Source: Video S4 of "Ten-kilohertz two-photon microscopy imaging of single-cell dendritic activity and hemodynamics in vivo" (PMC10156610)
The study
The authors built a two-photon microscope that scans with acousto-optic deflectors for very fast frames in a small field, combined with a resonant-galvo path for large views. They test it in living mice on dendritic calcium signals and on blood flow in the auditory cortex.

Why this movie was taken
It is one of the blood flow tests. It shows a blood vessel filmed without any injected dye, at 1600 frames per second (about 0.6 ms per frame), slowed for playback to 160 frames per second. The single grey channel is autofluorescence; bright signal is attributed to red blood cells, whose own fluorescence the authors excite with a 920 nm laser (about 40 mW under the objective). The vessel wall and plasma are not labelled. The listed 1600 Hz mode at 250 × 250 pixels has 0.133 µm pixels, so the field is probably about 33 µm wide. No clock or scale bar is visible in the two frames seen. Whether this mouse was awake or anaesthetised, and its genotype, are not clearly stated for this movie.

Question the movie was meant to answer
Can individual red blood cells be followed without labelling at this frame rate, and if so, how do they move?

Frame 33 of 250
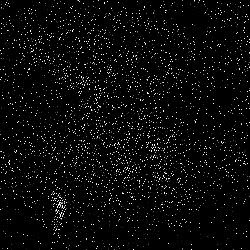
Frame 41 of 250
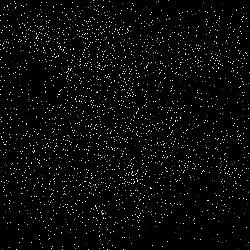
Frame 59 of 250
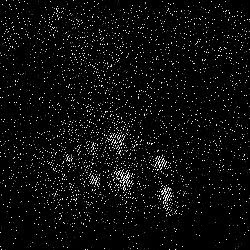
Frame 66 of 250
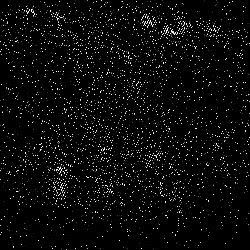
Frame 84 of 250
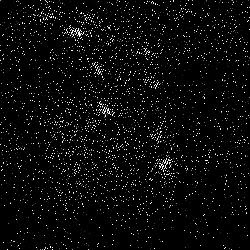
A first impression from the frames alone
Each displayed frame catches a moving cell twice, so the true interval between pictures is in doubt. Seen: cells appear as pairs along their own path, and the pair spacing equals half the movement per frame, upright in the main stream, level in the side stream and tilted around the bend. Inference: a displayed frame probably adds two scans. The background does not mention this. If the scans are full ones at 1600 Hz, the main flow is about 6.5 to 9 mm/s rather than 13 to 18 mm/s, and the clip lasts about 310 ms rather than 156 ms. The slow speed rhythm supports this reading: its period becomes about 144 ms, plausible for a mouse heart, instead of 72 ms, which would be unusually fast. Scanning along or against the flow would also bias the main-stream speed by roughly a tenth, but not that of a stream running across the slow axis.

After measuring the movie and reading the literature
Each movie frame is two scans added together
In this blood-flow clip each shown picture combines two successive scans, so moving cells appear twice and the clip really advances at 800, not 1600, pictures per second; the paper's own figure uses single scans, and its reported speeds fit those.

Not testable here: the raw files and a bead at known speed. Only partly passed: the twin-phase test, where 3 of 9 pairs go the wrong way. The rest supports the first reader's central claim.

Red cells appear as twins. Of 130 main-stream pairs, 112 continue at the position expected if the pair spacing is half the step per frame; of 10 side-stream pairs, 8 do (chance 4-8% per position). The mean profile in the next frame peaks at 2.0 spacings (main) and 2.1 (side). The farther twin is found less often, 28 of 95 in the main stream, and pooled side-stream autocorrelation shows no separate peak. I counted pairs, not all cells.

The clearest evidence is the paper's own figure. Fig. 4(f) follows one cell through single scans at 125.6, 126.3, 126.9 and 127.5 ms. Its path is in frames 76-78, the best match of 248 start frames, and frame 77 holds the cell at both the 126.3 and 126.9 ms positions. This is one cell.

The whole-frame clock extends it. Laser pulses leave a lattice in the pixels. One scan should move its phase by 0.015 cycle, two by 0.030; it moves by 0.029-0.030. In both unlabelled control movies the step is that of one scan per frame. Phase slips, mostly on a 4000-line grid in the controls, fall on multiples of eight frames in 18 of 18 cases here, giving 500 lines per frame. Each slip is shared by two steps with a loss of lattice contrast, as expected if it lies between two scans of one frame. In slip frames, 8 of 9 continued pairs differ in phase by more than 0.08, 6 in the expected direction; none of 111 other pairs is below -0.08.

So the shown interval is 1.25 ms, the clip lasts about 312 ms, and main-stream speed is 7.3 mm/s (5.2-10.2), near the controls' 9-11 and the paper's 9.466. Why scans were combined, and by which operation, is untested.

Two side claims do not stand as written. The fast axis lies along the main stream, so scan bias falls on the side stream (size inferred). The rhythm explains 17% of the variance over two cycles and proves nothing.

The text read does not mention pairing, but the figure shows the raw scans and the velocities fit them. This is a display step, with no new biology and no sign that the published speeds are wrong.

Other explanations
1. Real neighbours in file: 112 of 130 main and 8 of 10 side pairs continue at the half-step position (chance 4-8% per position), and Fig. 4(f) shows one cell per scan where frame 77 shows two. About 0.01 as the general cause; it surely explains some single pairs, including perhaps the 3 wrong-direction ones.
2. Two faster scans inside one true 0.625 ms frame: against it are the Fig. 4(f) time stamps (n=1 cell) and the lattice advance and slip grid, which give 500 lines per frame at the paper's line rate. About 0.01.
3. Fixed optical or acoustic ghost: spacing follows flow direction and varies, IQR 30-39 px. Below 0.01.
4. Interlaced or back-and-forth scan: consecutive rows of a blob are filled (one patch); phase is uniform over ten column bands in the slip frames printed. Below 0.01.
5. Codec or player blending: not excluded as the tool used, but it would have to combine scans strictly in twos; SD005 and SD006 do not show it. About 0.01; the time interval would be the same.

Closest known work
PMC10156610 (source, opened): nearest. Its Fig. 4(f) shows, as single scans, the cell seen double in frame 77. Left as new: only that the video is paired, which the passages read do not state.
PMC9191662 (opened, passages): 1 kHz two-photon flow in mouse; cells resolved at 1 kHz but not in 100 Hz binned images. Same effect of binning, declared there.
PMC6610068 (opened, passages): scan speed and direction bias red-cell velocity in line scans. Bears on the bias remark, not on paired frames.
Other search hits were read as titles and openings only.

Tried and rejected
A check ran out of memory and was redone. Sixteen-frame correlation windows were too blurred by mixed speeds. The side-stream autocorrelation gave no separate peak, so level twins rest on 10 pairs only. I had cited a check for level twins; that is withdrawn. The unfiltered phase test mixed in pairs of different cells and was repeated on continued pairs, where 3 of 9 still have the wrong direction. SD005 and SD006 cannot show or exclude twins by eye, since a step per scan (8-14 px) is about a cell's size; their control rests on the lattice. In SD005 and SD006 a few slips fall outside the main pattern in size (+0.047, +0.057) and some grid positions have none. For SD002 and SD003, slips every 10 shown frames suggest 5 and 10 scans per frame, but only alternate frames were available and the lattice step was not tested against a prediction.

